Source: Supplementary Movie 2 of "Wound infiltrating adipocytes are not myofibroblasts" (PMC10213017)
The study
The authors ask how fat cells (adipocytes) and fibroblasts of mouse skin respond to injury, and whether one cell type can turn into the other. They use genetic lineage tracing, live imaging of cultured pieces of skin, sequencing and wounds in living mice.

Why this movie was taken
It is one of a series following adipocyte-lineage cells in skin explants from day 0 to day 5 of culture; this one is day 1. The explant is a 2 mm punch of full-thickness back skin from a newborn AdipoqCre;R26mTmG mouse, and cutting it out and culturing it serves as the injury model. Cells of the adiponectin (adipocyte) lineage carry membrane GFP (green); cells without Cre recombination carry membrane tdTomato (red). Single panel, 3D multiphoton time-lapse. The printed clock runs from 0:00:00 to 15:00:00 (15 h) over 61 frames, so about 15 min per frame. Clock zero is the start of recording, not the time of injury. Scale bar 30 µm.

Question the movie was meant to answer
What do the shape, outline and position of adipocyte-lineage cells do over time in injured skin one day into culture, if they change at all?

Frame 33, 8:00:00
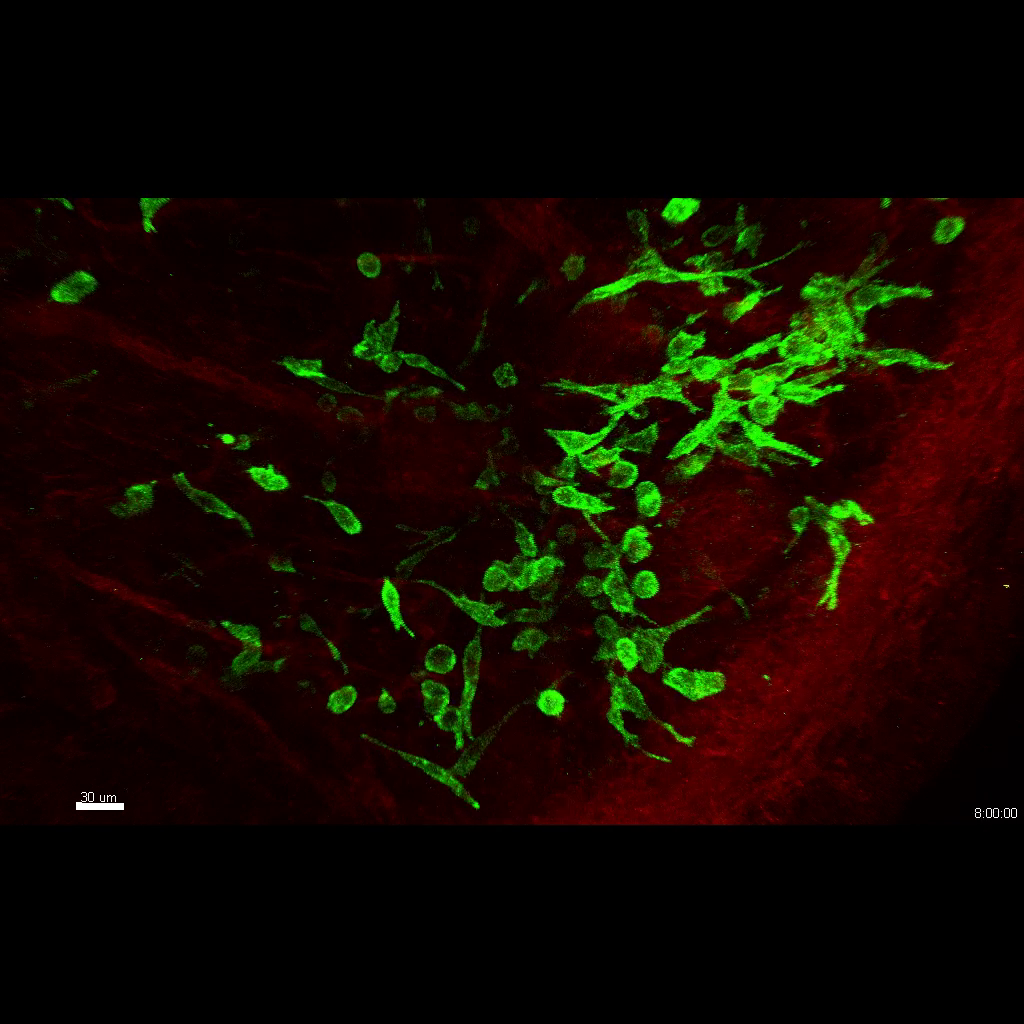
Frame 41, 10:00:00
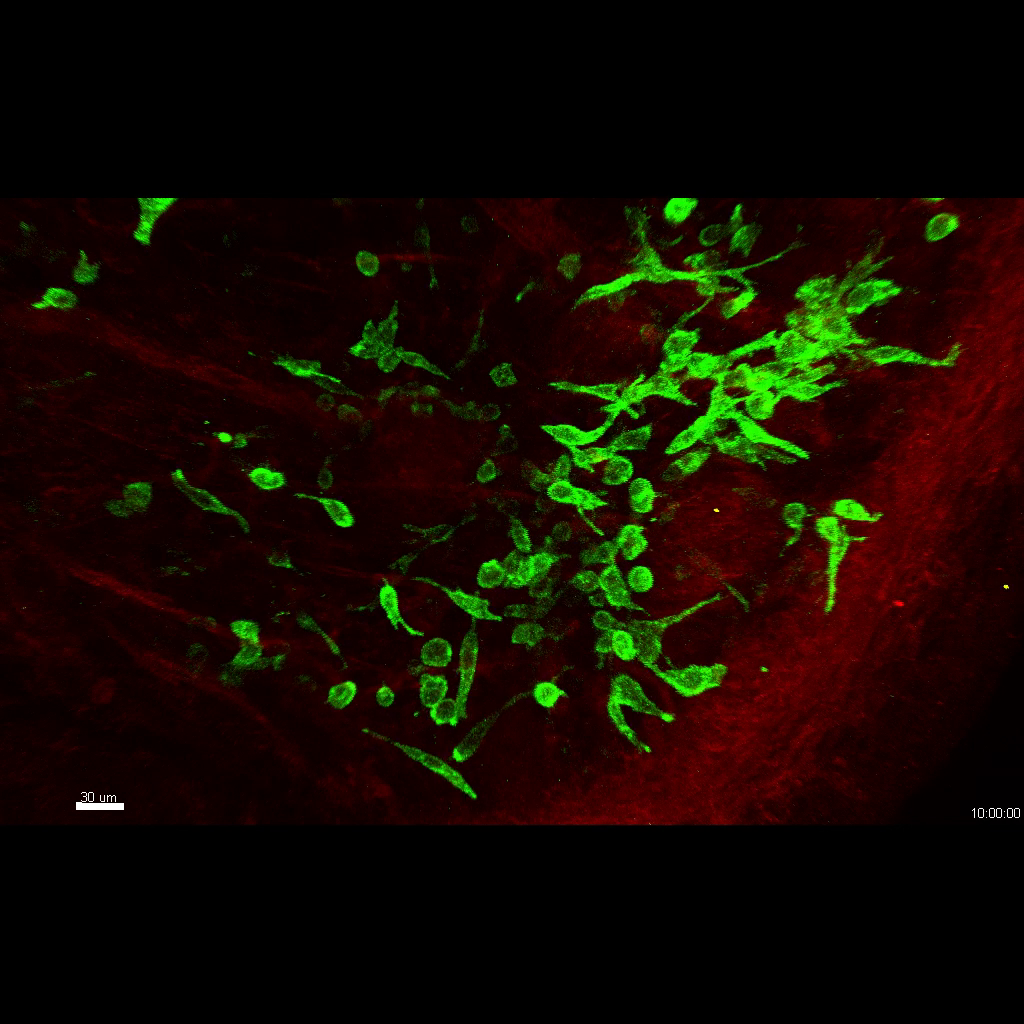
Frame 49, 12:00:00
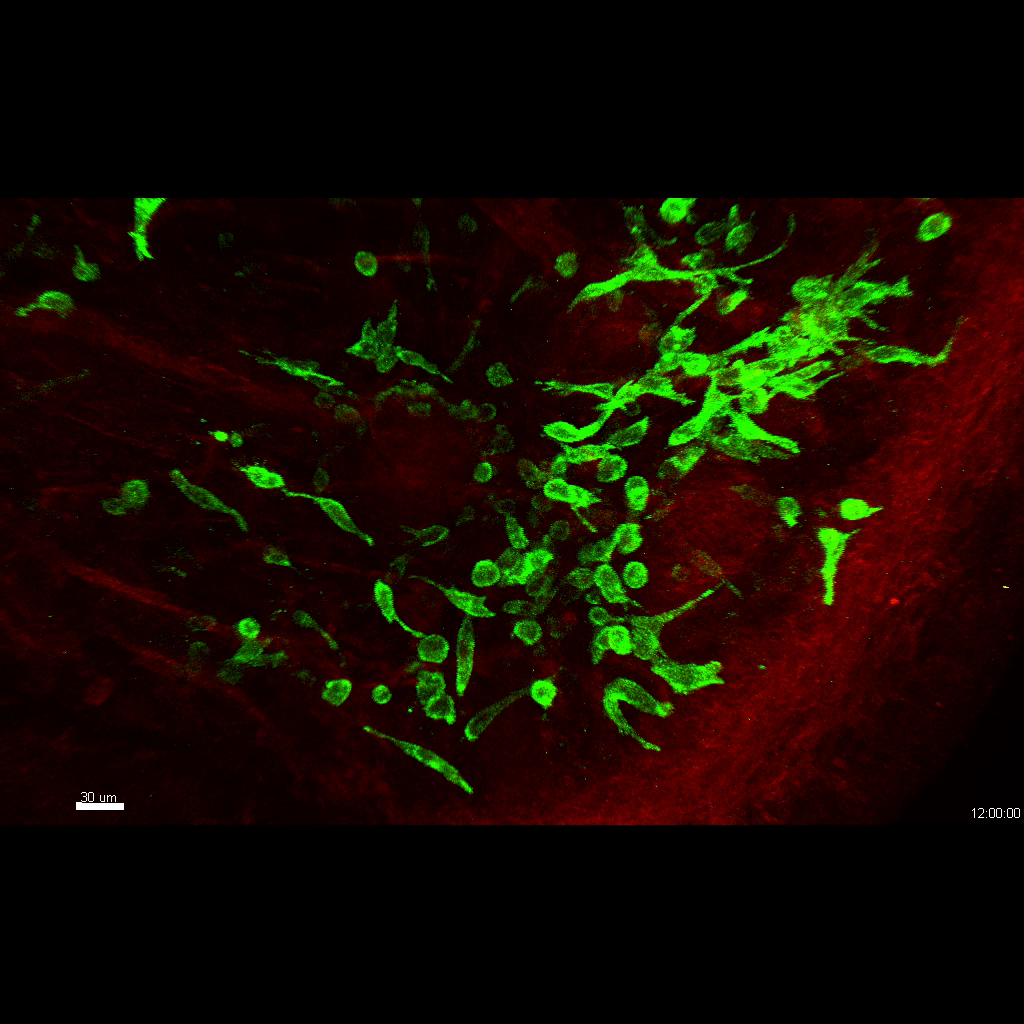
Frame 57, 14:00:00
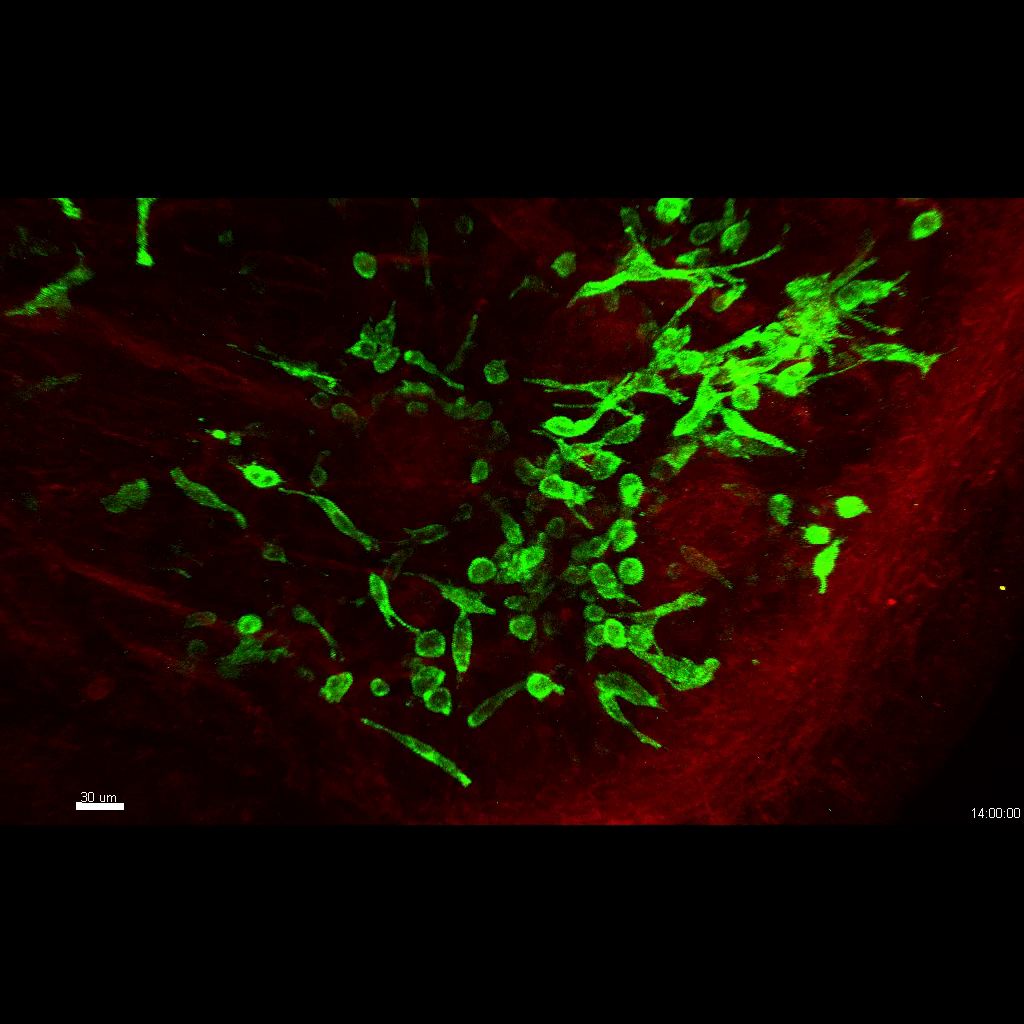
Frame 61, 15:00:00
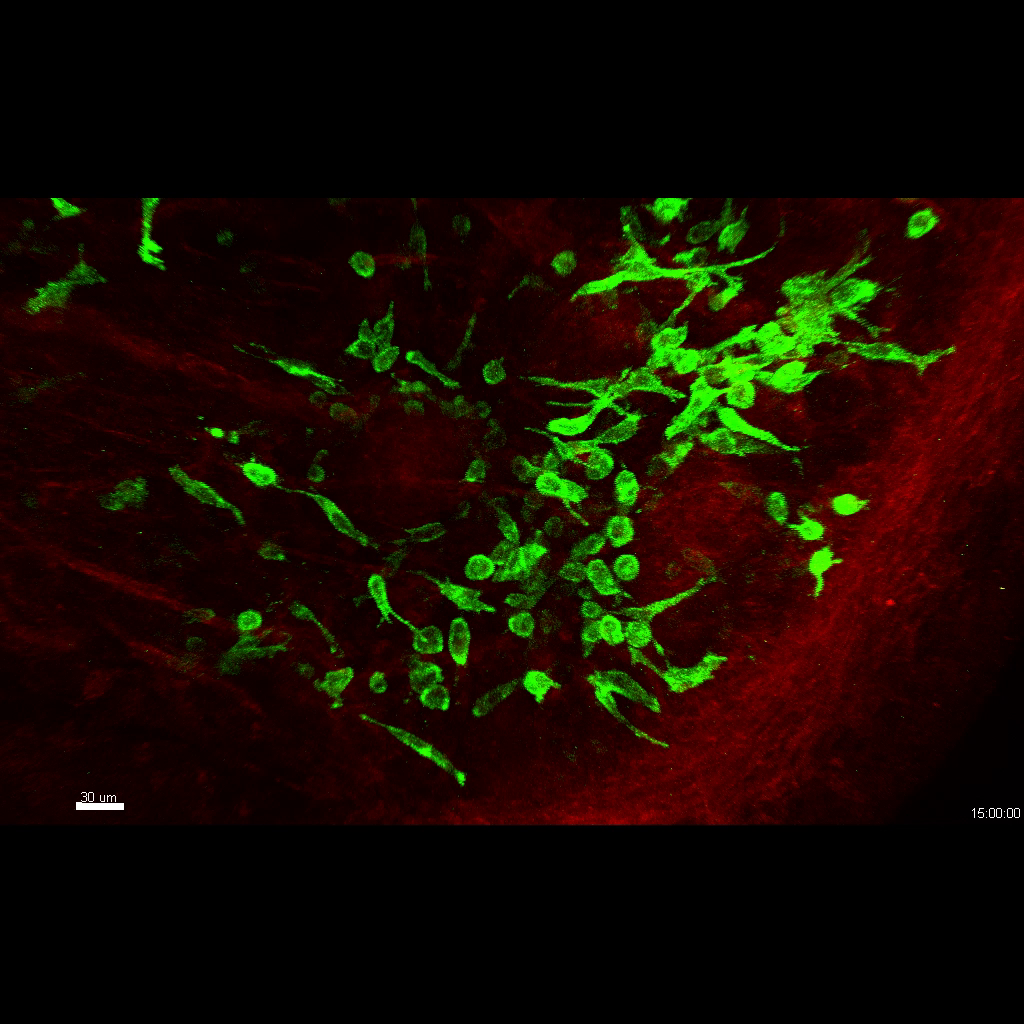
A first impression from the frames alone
A branched margin group breaks up into compact, separate bodies while the nearby network holds together. The frames show the branched figure losing its strand to the network and shedding a small rounded body at about 9:00 and an oval one by about 10:00. The remaining long-process cell resolves into two bodies by about 13:15. All end compact and bright, with short points and no lasting long process. Local loss of matrix or cell-cell adhesion near the cut could cause this. It could also be early stress, or a switch from anchored, mesenchymal shape to a weakly adherent shape before migration. The last reading would matter most, because a compact cell with short protrusions may be getting ready to move rather than reverting to an adipocyte. The brightening fits membrane concentrated by shrinkage, but the whole field also brightens somewhat.

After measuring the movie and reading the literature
Overlapping branched fat-lineage cells retract and round up
Near the cut edge of cultured mouse skin, one star-shaped tangle, apparently about four neighbouring fat-lineage cells, pulls in its long arms and separates into four compact bodies that still carry short spikes; the source paper already describes such shape reversals, and why it happens here is untested.

What cannot be tested comes first. The file is a projected membrane-colour movie without nuclei, death dye, collagen signal or follow-up, and I did not measure compaction against distance from the cut. The cause is therefore open, and the claim covers one group.

The event itself is real. At a fixed threshold the star is one low-solidity object (0.39-0.53), 68-88 µm long, until frame 37, and at the higher threshold four bodies of 180-300 µm2 with solidity 0.71-0.97 at frame 61. The lower threshold still joins two of them at frame 61. Separation takes place at about frames 41, 45 and 52-54, close to the reader's times. Parts of differing brightness can be told apart long before they separate, and the bodies match whole rounded cells in the paper. So I read it as neighbouring cells pulling in their arms, not one cell fragmenting; that is inferred. Projected area falls 17% from frame 1 but is flat from frame 17. Brightening says little: a stable cell brightens 45% and a third of the star saturates.

Why it happens is less certain. None of the 4 bodies re-elongates before the end, although 2 carry new or persisting short processes at frames 57-61. One interior cell does go from compact to elongated, so reversal occurs in this explant. In the day 2 movie one branched group collapses within a few frames, shrinks further with specks nearby and does not re-extend. That fits stress or death at least as well as shape cycling. I give cycling 55% and stress or death 28%.

Nor is the edge established as the cause. Two hand-picked cells farther from the edge also shorten, but isolated interior objects as a class do not become more compact, which leaves room for an edge effect. The network staying together is seen by eye only. Of five other movies opened, one repeats the event; one had nothing to test and three were viewed sparsely.

The source paper states that these cells switch back and forth between round and elongated shapes, citing Movie 3, and plots a return to round by day 5. For Movie 2 it mentions only filament extension. What remains new is one undescribed day 1 example. Fig 2 and Supplementary Fig 2 were viewed; Fig 3 on day 1 tracks was not. Drosophila fat body cells migrate without adhesion, but nothing here tests that idea. Verdict: observation confirmed with corrected wording, explanation undecided, novelty low.

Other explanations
Causes, summing with (B) to about 100%: (1) Stress or early death, including from long imaging, about 28%. For: all 4 bodies end compact and bright, none re-elongates, and the Movie 3 group rounds within about 4 frames, then shrinks with nearby specks. Against: new spikes at frames 57-61 and no visible fragmentation. No death dye, so not decidable. (2) Local loss of matrix or cell adhesion near the cut, about 10%; needs collagen signal and a rate against distance, not available. (3) Weakly adherent state before migration, about 5%; needs follow-up past frame 61, not available. Rivals to (A): fragmentation or division of a single cell, about 10%, because there is no nuclear marker; the last pair looks like a round body lying over a branched one from frames 39-44, unlike a rounded dividing cell. Pure display or focus artefact for shape, below 5%; display gain, or better signal with time, is likely for much of the brightening.

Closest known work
PMC10213017 (source, opened, nearest): same lineage, explants and movies; reports reversible round/elongated switching. Left as new: only an undescribed day 1 example of retraction in one touching group, with the timing above. PMC6113741 (opened): Drosophila fat body cells migrate to wounds without adhesion; no branched-to-compact change in the passages read. PMC7442643, PMC11640804, PMC4406742, PMC7648088: abstracts only; adipocyte identity loss, dedifferentiation, or fascia fibroblast migration, none describing this event.

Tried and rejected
General field-wide compaction: not supported. Automatic tracking of single interior cells jumped between neighbours and is not used. Automatic spindle length too noisy; only the final length and the pictures are used. Regional brightness and shape counts had too few star or network objects to compare. Brightening as evidence of shrinkage: rejected. Needed and not run: rate of compaction against distance from the cut, nuclear count, viability, follow-up into day 2. Failed array saves were rerun.

